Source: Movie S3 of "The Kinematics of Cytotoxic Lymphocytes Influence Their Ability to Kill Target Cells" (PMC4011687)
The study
The authors culture primary mouse keratinocytes (skin cells) as targets, add activated cytotoxic CD8+ T cells, and use long fluorescence time-lapse imaging with software tracking to study T cell movement, contact with targets and cell death.

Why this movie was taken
It is the tracked version of another movie (S2) of the same co-culture. The T cells come from EGFP-expressing mice (green, nuclear-targeted EGFP). The caption describes effector memory phenotype cells, made by prolonged stimulation with peptide. It is unsure whether these keratinocytes carry the SIINFEKL peptide: the S2 caption says they do, but parts of the text cite S2 and S3 as co-cultures without it. T cells were found by size and fluorescence; lines are tracks with 20-frame tails, colour-coded for displacement. The keratinocytes are not evident in the two frames seen. The assay also used a red dye for active caspase-3 (apoptosis), but no red is evident in those frames. Single panel; printed clock 0:00:00 to 30:08:24 (h:min:s), 114 frames, about 16 min apart if evenly spaced. Scale bar 50 µm.

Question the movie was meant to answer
How do the T cells move over about 30 h in co-culture, how far do they get from where they started, and what becomes of them?

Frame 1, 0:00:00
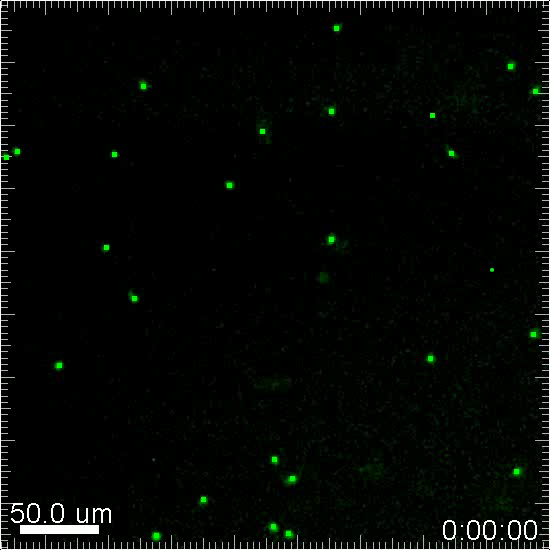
Activated CD8+ T cells have been placed among keratinocytes, the epithelial targets they would patrol in skin. In other systems, effector T cells crawl by amoeboid movement, using actin flow at the front and myosin contraction at the rear, while their receptors sample peptide–MHC class I on each cell they touch. Recognition usually makes them slow or stop and form a synapse. Perforin and granzymes released there can then activate caspase-3 in the target. Without cognate peptide, they tend to break contact and keep searching. Whether these keratinocytes carry SIINFEKL is uncertain, so either arrest or continued wandering is possible.

About 26 objects are detected, scattered singly or in loose pairs across a field roughly 350 µm wide. The untracked movie of the same field (S2) shows that about 23 are T cells: two are fixed specks and one, at upper centre-left, sits on a clump of caspase-3-positive dead cells. The keratinocytes and the caspase-3 dye are simply not displayed in this tracked version, so its lack of signal says nothing about death. In S2 a few small caspase-3-positive bodies are already present, and the central T cell already touches a rounded keratinocyte.

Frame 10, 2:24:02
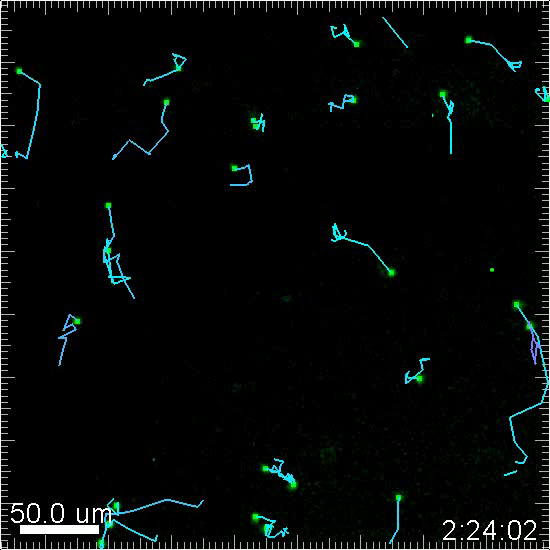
The T cells are moving, and they differ widely in how far they get. One near the right edge travels about 100 µm from its start, while others, including the pairs near the lower edge, remain within roughly 10–20 µm. The central cell loiters for about an hour and a half, then shifts roughly 45 µm, with steps averaging at least 1.4 µm/min. This is not a departure from its target: in the untracked movie (S2) it stays against one keratinocyte that rounds, stretches and moves, so the T cell probably rides along or follows it. Part of the short-range motion of all cells may likewise be passive, because caspase-3-positive dead bodies in S2 also shift, by a median of about 3.4 µm per frame against 5.6 µm for EGFP cells.

At the lower left, two separated cells converge within about an hour and remain near each other; chance, a shared keratinocyte or a soluble cue could bring them together. The left-hand pair lies along one elongated keratinocyte, so these two are probably sampling the same target. There is no general arrest, but at least one T cell holds its contact throughout. The small fixed spot at mid-right never moves and is debris.

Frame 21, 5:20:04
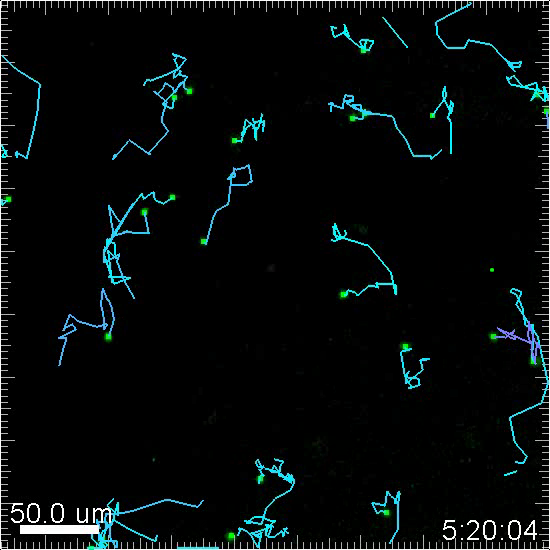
The T cells are still searching, and rest or roaming is proving temporary. A loiterer near the upper centre held still until about 3:44, then crawled roughly 45 µm away. The central cell stays on its keratinocyte until about 3:44; the untracked movie (S2) then shows the two part, with the keratinocyte moving off and the T cell remaining nearly still for over an hour. Its first contact therefore lasted nearly four hours and ended without caspase-3 signal in the target. The long-range cell at the right edge also turned back, probably by rebuilding its actin front in a new direction.

At the upper left, two cells stay within about 10–20 µm of each other for over two hours, still shifting about; in S2 they sit beside the tip of a long, thin keratinocyte, so a shared target is likely, though not proof of recognition. One lower-edge cell has left its pair, so that confinement was not permanent.

Cells cross the field borders, so lost detections need not mean death. One upper-right track now ends on a fixed speck, while a new track begins nearby, probably the same cell with its identity lost.

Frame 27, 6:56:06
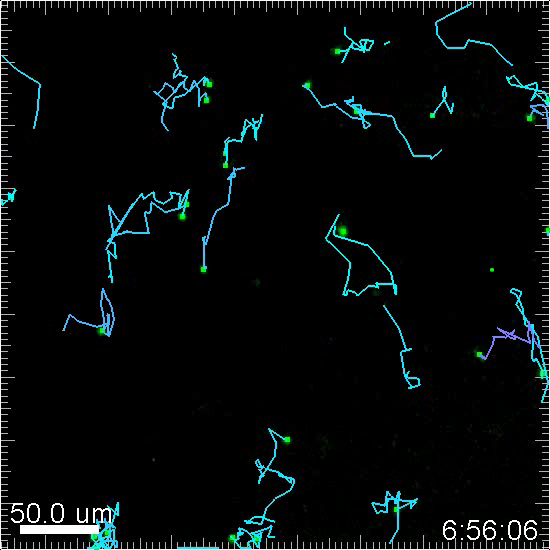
The T cells keep alternating pauses with bursts of movement, and contact with keratinocytes explains some of it. The central cell returns to within about 5–10 µm of where it began, erasing its earlier 45 µm of net progress. In the untracked movie (S2) a rounded keratinocyte approaches it, the two touch by 6:08 and they then shift together, so this loop reflects a re-formed contact as well as crawling. The upper-centre cell pauses, jumps about 17 µm between 5:52 and 6:08, then holds nearly still again.

Pairs form and dissolve. One of two neighbours at the upper right leaves, travelling about 35 µm by 6:24, while two left-hand cells close from about 20 to 8 µm. The upper-left pair shifts together by roughly 15 µm with the tip of its elongated keratinocyte, so the shared target is moving.

The detection that becomes two at 6:08 lies on the caspase-3-positive clump of dead cells, so it is not T cell division. A lower-central track stops after 6:24: S2 shows that cell losing EGFP and turning caspase-3 positive between 5:52 and 6:24, so this T cell died, probably from apoptosis unrelated to any visible target contact.

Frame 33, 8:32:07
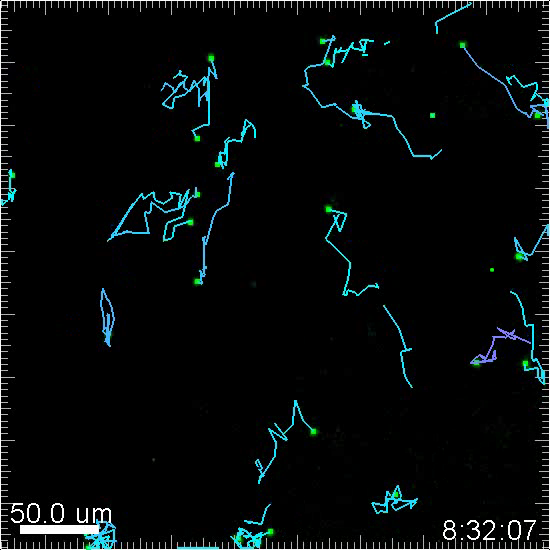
Most T cells keep making and breaking associations, but the central one does not: in the untracked movie (S2) it remains pressed against the same rounded keratinocyte throughout, changing position around its edge. Its lingering near the start is therefore a sustained contact, although the keratinocyte shows no caspase-3 signal.

The upper-left pair, together for hours at the tip of an elongated keratinocyte, splits between 7:12 and 7:28 and ends about 50 µm apart. One partner moves down alongside that keratinocyte, toward the clump of dead cells. One left-hand neighbour, near the lower part of the same keratinocyte, leaves, reaching roughly 33 µm from the other by 7:28, then returns to within about 15–20 µm. Such repeated repolarisation suits searching along a cell surface. At the upper right, one cell runs persistently for about 60 µm in roughly an hour.

The doubled detection of 6:08 reads as single on several frames, as expected for variable spot detection on the dead clump. The central cell briefly loses its marker at 8:16 while its EGFP remains, so dropout need not mean death. The upper-right spot stays exactly fixed, so it is debris.

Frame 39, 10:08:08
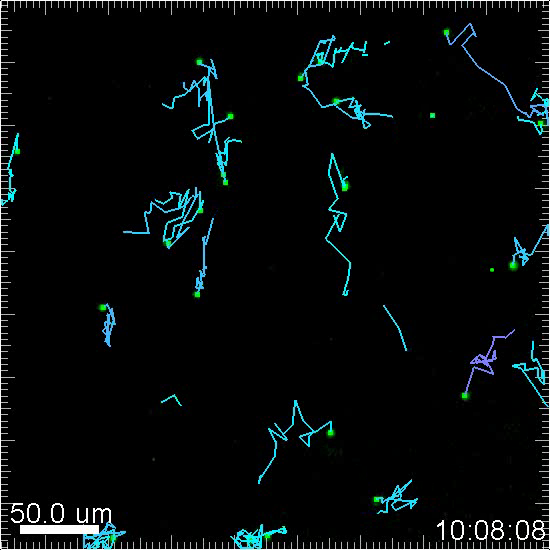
Many T cells search by local back-and-forth crawling, and the keratinocytes shape where they go. The lower of the left-hand neighbours shuttles repeatedly along nearly the same line while the other stays close, so their separation swings between about 14 and 35 µm. The untracked movie (S2) places this line along the lower part of an elongated keratinocyte, so the cell is probably repolarising front to rear while its path follows that surface.

The central cell shifts roughly 35 µm by 9:52, then back about 20 µm. In S2 it stays attached to its rounded keratinocyte in every frame, so the pair moves together and this is sustained contact rather than free search; the keratinocyte remains caspase-3 negative. The upper-right runner loses its persistence and zigzags locally, whereas the cell with the greatest displacement, near the right edge, resumes travel with a step of about 20 µm.

The new straight 65 µm line in the upper left is an identity swap: two T cells occupy its top and middle, and the object at its bottom is the caspase-3-positive dead clump. A right-edge cell crawls toward the border and disappears, consistent with exit rather than death.

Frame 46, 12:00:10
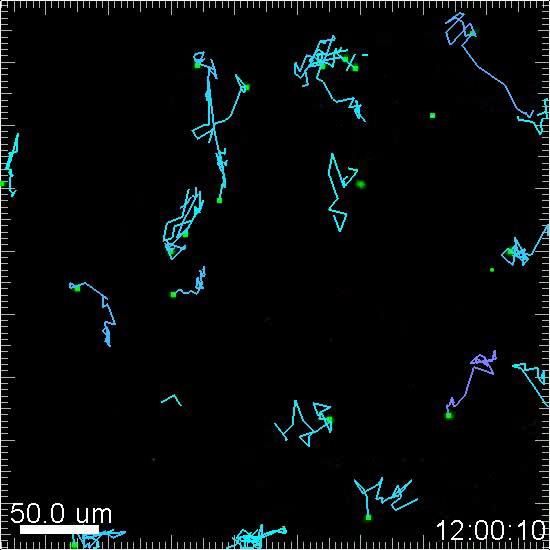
The T cells are still exploring by crawl-and-pause, and some that looked confined become mobile again. The cell at the left edge of the group leaves its small strip, crawls about 25 µm by 11:28, then pauses and starts to turn back. The reverse also happens: the most displaced cell advances about 12 µm by 10:24, then dawdles, and the upper-right cell loops locally. Probably each pause ends when the cell re-forms an actin-rich front.

At the upper centre, one cell crawls up to join its neighbours, leaving three within about 20 µm. The untracked movie (S2) shows them beside the rounded end of the elongated keratinocyte, with a small caspase-3-positive body among them; a shared target or soluble cue is possible, but they keep shifting.

The central cell's track ends after 10:40, yet its EGFP glow continues, shifting about 16 µm between 11:12 and 11:28. S2 shows it alive and still moving around the edge of the same rounded keratinocyte, now about six hours into this contact, with no caspase-3 signal in the target. The lower-edge pair goes undetected by 12:00 right at the border, so exit is likely.

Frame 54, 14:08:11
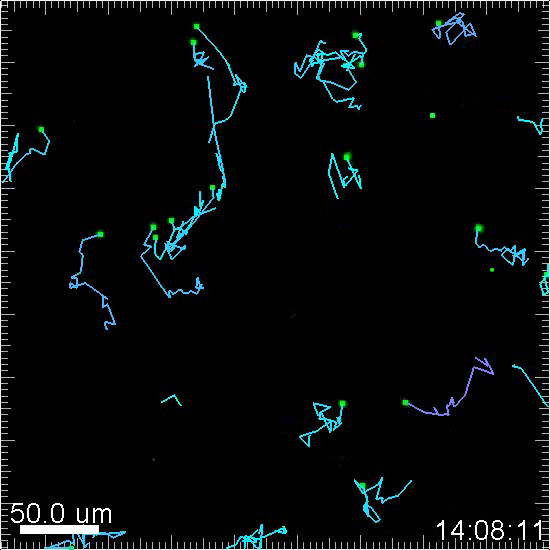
The T cells resume roaming after their pauses, and searching still dominates at 14 h. The most displaced cell rests until about 13:04, then crawls nearly 30 µm farther. The previously looping cell at mid-right leaves its knot, and an upper-left cell pauses before running up to within about 10 µm of another.

Below the left-hand neighbours, one cell lingers until 13:04, then steps about 25–30 µm by 13:20, or at least 1.6 µm/min, and keeps going, leaving three cells within about 15 µm, just beyond the lower end of the elongated keratinocyte. In other systems, cytotoxic T cells engaging targets secrete CCL3 and CCL4, which recruit more T cells (PMC7669268); here that is a guess, and crossing paths could suffice.

The central cell regains its marker by 12:16. In the untracked movie (S2) it is still on its rounded keratinocyte, eight hours into the contact, and the target remains caspase-3 negative. One upper-centre cell goes unmarked by 14:08, when S2 shows an extra caspase-3-positive body of T cell size there, so it probably died. Meanwhile, a cell from the left border crawls inward about 40 µm.

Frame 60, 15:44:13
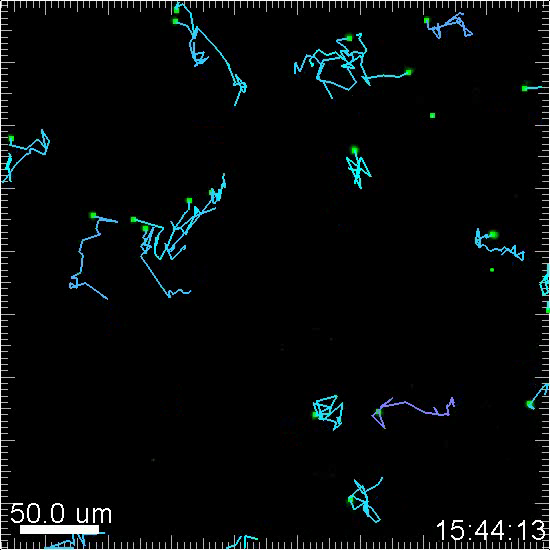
The T cells are still searching by crawl, reversal and pause, and their associations keep loosening. The three cells beneath the left-hand group disperse: one crawls steadily away to within about 15 µm of the shuttling cell, while the other two drift outward. This weakens the guess that they were recruited to a shared target; crossing paths suffices. At the upper centre, one cell turns sharply and runs about 25–30 µm away from its neighbour after 14:56, with a small caspase-3-positive body at its side in the untracked movie (S2). The upper-left pair instead moves the same way toward the border, its gap varying from about 7 to 24 µm, so any coupling is loose.

The exception is the central cell. S2 shows it touching its rounded keratinocyte in every frame from 6:08 to 15:44, about nine and a half hours, while the target stays caspase-3 negative. So stable attachment occurs here, but on this cell it does not lead to visible killing.

Persistence also fades: the most displaced cell advances about 16 µm by 14:24, then zigzags locally. Another cell shuttles in steps of up to 18 µm within a small area. Cells appear from the right border, consistent with two-way traffic there.

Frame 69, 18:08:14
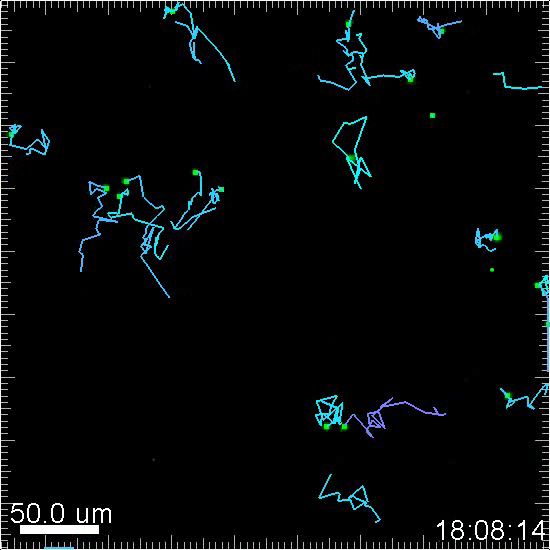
The T cells are still searching at 18 h, and loose groups re-form as readily as they dissolve. In the left-hand group, one cell crawls away from its companion until about 17:04, then turns sharply; by 18:08 three cells lie within about 13 µm, down from a spread of about 42 µm at 16:32. A shared keratinocyte or soluble cue is possible, but the earlier trio dispersed, so chance crossings may suffice.

The most displaced cell loops locally, then closes on the shuttling cell, narrowing their gap from 40 to about 11 µm. The central cell's burst of about 23 µm by 16:00, at least 1.4 µm/min, is a true detachment: the untracked movie (S2) shows it leave its keratinocyte, stay apart until about 17:20, then return to touch the same cell by 17:36. The target is still caspase-3 negative, so the T cell let go without visible killing and re-engaged.

Two tracks stop well inside the field, and S2 points to death for both. The newcomer from the right border loses EGFP after 16:32 and becomes ragged and faintly caspase-3 positive. Near the last position of the lower cell, a caspase-3-positive body of T cell size is present by 17:52.

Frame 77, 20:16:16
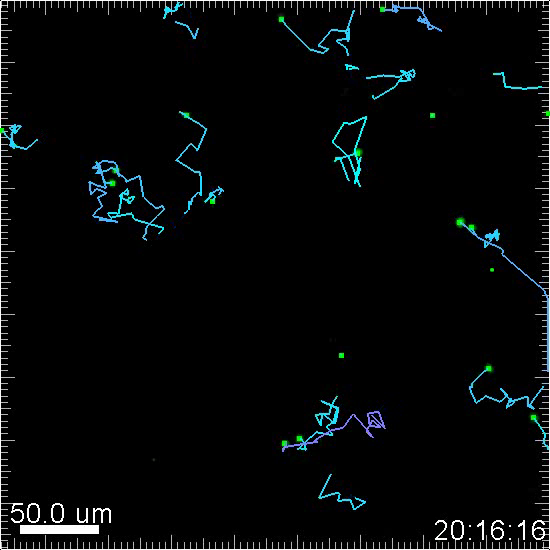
The T cells are still searching at 20 h, but now several crawl in pairs. The most displaced cell and the formerly local shuttler travel the same way from 18:24, staying about 8–10 µm apart; the pair ends roughly 20–40 µm from its start. At mid-right, a cell from the border reaches a locally dithering one by 18:56, and after 19:28 they move off together by about 25 µm. Following a keratinocyte surface, one another or a soluble cue could each explain this.

The central cell finally releases its keratinocyte at about 19:12 and stays EGFP bright as the keratinocyte moves away, still caspase-3 negative in the untracked movie (S2).

Death thins the searchers. In the left-hand trio, two cells crawl up and circle back about 10 µm apart, but the third, already dim, loses its marker after 19:28 and is clearly caspase-3 positive by 20:00. The upper-centre runner loses EGFP and turns caspase-3 positive by 19:44. A cause cannot be seen; activation-induced death, lack of survival signals or damage by neighbours are all possible. Meanwhile another upper-centre cell covers about 28 µm between 19:28 and 20:00.

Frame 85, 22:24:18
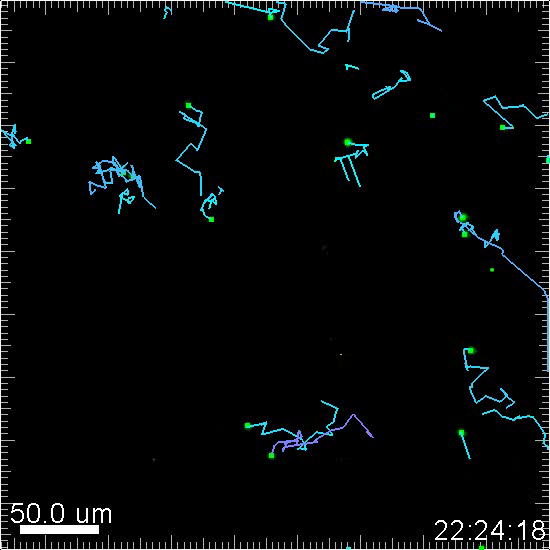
The T cells are still searching at 22 h, and the two travelling pairs behave differently. The lower pair loosens from about 10 to 25 µm, although both cells keep crawling the same way; they appear to trade places at 20:32, so their identities may be swapped. The mid-right pair stops advancing and dithers locally, staying roughly 10 µm apart. In the untracked movie (S2) small caspase-3-positive bodies lie beside these two, and a large rounded keratinocyte stands nearby but not in contact, so they may be held by each other or by debris rather than by a target.

A cell from the right border crawls inward about 40 µm, then turns sharply and covers about 25 µm by 22:08, at least 1.6 µm/min, so fast amoeboid movement persists late in culture. The two left-hand cells stay close and keep turning locally, with their dead third neighbour still beside them.

The intermittent upper-centre marker from 20:32 is not the earlier runner returning: S2 shows no EGFP T cell there, only a dark streak beside a caspase-3-positive body. The second lower-right detection at 22:08 is likewise empty, so one T cell, not two, is present there.

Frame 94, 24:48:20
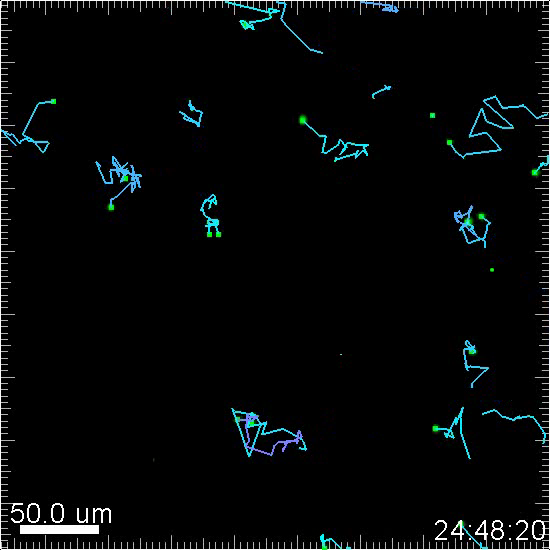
The T cells are still searching at nearly 25 h, and fast crawling continues alongside tight local turning. The cell that came from the right border zigzags over roughly 100 µm of path for only about 35 µm of net progress, probably by repeatedly rebuilding its actin front. A left-border cell lingers until about 24:00, then takes a step of about 21 µm, at least 1.3 µm/min. The upper-centre cell breaks away toward the left and, in the untracked movie (S2), reaches the rounded end of the elongated keratinocyte.

The most telling contact is at mid-right. One partner loops out to about 19 µm and returns; in S2 it touches a large keratinocyte with a long process from about 24:16, with its companion close by. The keratinocyte shows no caspase-3 signal up to 24:48. In the lower pair, advance gives way to back-and-forth movement, closing the gap from 25 to about 10 µm. The left-hand pair separates to about 20 µm.

The detection that becomes two near the left-hand group by 24:48 lies on the caspase-3-positive dead clump, so it is not division. The upper-left cell goes unmarked after 23:12; S2 shows it lose EGFP and turn faintly caspase-3 positive, so it died.

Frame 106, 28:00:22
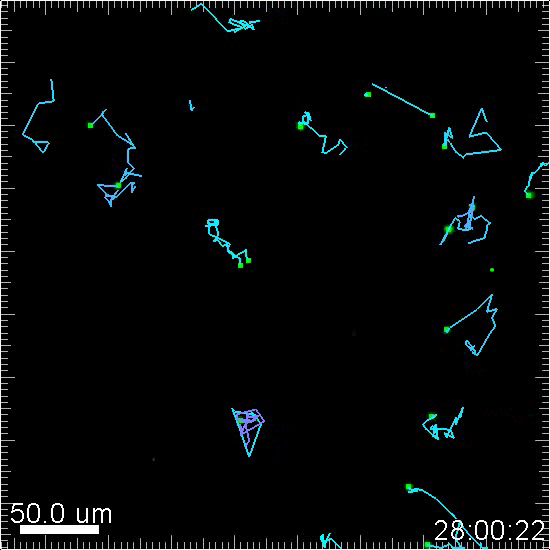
A keratinocyte dies beside T cells. At mid-right, the untracked movie (S2) shows the large keratinocyte that a T cell had been touching turn caspase-3 positive from about 25:04, brightening until about 27:12, with both EGFP cells still within roughly 10 µm at the start. The order, contact then caspase-3, fits T cell killing, but one event cannot exclude spontaneous death; similar co-cultures without peptide lose under 7% of keratinocytes in 30 h (PMC5814191). One T cell then strays to 30 µm before partly returning.

More T cells now linger in small areas: the upper-centre cell beside the rounded end of a keratinocyte, the right-hand zigzagger and the most displaced cell each turn within roughly 10–20 µm. Others stay motile: one lower-right cell crawls about 40 µm, reverses after 26:56, covers some 34 µm by 27:28 and rests. The left-hand pair splits to about 40 µm.

One cell of the lower pair turns caspase-3 positive by 25:20. The left-border cell loses its marker after 25:20, but its body persists, caspase-3 negative, until at least 26:08. The object drifting about 25 µm near the left-hand group is the dead clump, and the straight upper-right line is a linking error. About 11 detections are T cells.

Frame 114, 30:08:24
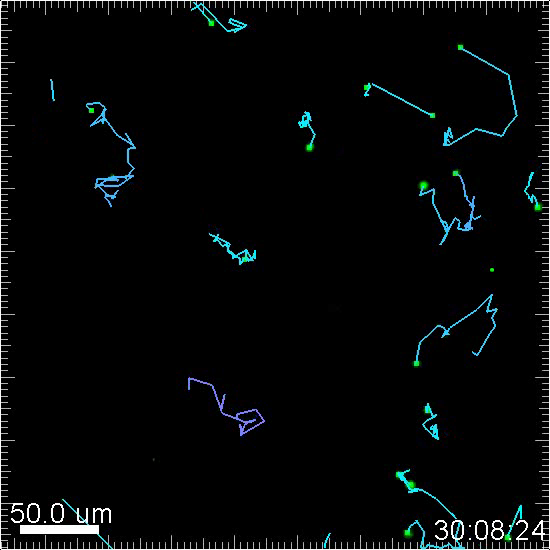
Surviving T cells are still motile at 30 h, and several that were lingering at 28 h set off again. The right-hand zigzagger rests until 28:16, then arcs over about 115 µm of path, its last step about 34 µm, or at least 2.1 µm/min. The mid-right pair crawls the same way by about 25–30 µm while staying some 20 µm apart, leaving the caspase-3-positive keratinocyte seen in the untracked movie (S2); release after target death would fit, though so would a contact unrelated to it. The cell below leaves after 29:20. All probably rebuilt an actin front once local contacts released.

The most displaced cell moves about 38 µm out of its small area, then loses its marker well inside the field by 30:08. In S2 its body is still there, its EGFP gone, in a row with caspase-3-positive T cell-sized bodies, so it is probably dying.

About 13 detections are T cells, including newcomers at the lower border, against about 23 at the start, while small caspase-3-positive bodies in S2 rise from about 11 to about 30 over the movie. Wandering is thus sustained only in survivors; much of the loss of tracks is T cell death.

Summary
Activated CD8+ T cells crawled, paused and turned among keratinocytes for 30 h, while their number fell. In other systems, effector T cells crawl by actin flow at the front and myosin contraction at the rear, and arrest when they recognise peptide–MHC. The tracked version displays neither keratinocytes nor caspase-3; the untracked movie of the same field (S2) shows both.

About 26 detections at 0:00:00 included about 23 T cells, two fixed specks and a caspase-3-positive dead clump. The central cell's 45 µm excursion and return by 6:56 largely followed its contacts: it stayed on one keratinocyte until 3:44, then on a rounded one from 6:08 to 15:44 and again from 17:36 to 18:56. Neighbours met and parted, including the upper-left pair after 7:12 and a trio that formed by 14:08 and dispersed by 15:44. From 18:24 two pairs travelled together for a time. At about 25:04 a mid-right keratinocyte touched by a T cell turned caspase-3 positive. By 30:08 about 13 T cells remained, some still fast, at up to at least 2.1 µm/min.

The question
Movement is clear: pauses, short runs and reversals give long paths but modest displacement, often tens of micrometres. The most displaced track shifts about 180 µm between 8:32 and 30:08 if its identity held; a swap at 20:32 is possible. Some small-scale motion may be passive, since dead bodies shift by a median of 3.4 µm per frame against 5.6 µm for EGFP cells. In peptide-loaded Movie S6 the median displacement over about 2 h 40 min is similar (18 µm), but the longest runs are longer (95th percentile about 80 against 45 µm, by automatic linking).

Fate: some cells cross borders, but most mid-field losses that can be followed end with EGFP lost, usually with caspase-3 signal (for example 6:24, 19:44 and 25:20), so T cells die progressively. Visible keratinocyte killing is rare here, and one long contact ended without it. This fits weak or absent recognition, but a single possible kill means it cannot settle whether SIINFEKL was present.

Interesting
1. One T cell held a rounded keratinocyte for about nine and a half hours, let go, and returned, yet the target stayed caspase-3 negative. The contact is certain; its cause (adhesion, weak recognition or failed killing) is not. Testing: image calcium and granule polarisation in such contacts, with and without peptide, and block LFA-1.

2. A keratinocyte became caspase-3 positive at about 25:04, within an hour of visible T cell contact, while nearby T cells survived. The sequence is fairly certain, T cell causation is only possible. Testing: compare caspase-3 onset in touched and untouched keratinocytes, with perforin-deficient T cells and without peptide.

3. Left-hand T cells shuttled along an elongated keratinocyte, and others gathered at its ends until about 14:08. The keratinocyte surface probably guides them; confidence is good for the alignment, moderate for the cause. Testing: label keratinocyte membranes, image every 1–2 min, and compare T cell direction with the local keratinocyte axis.

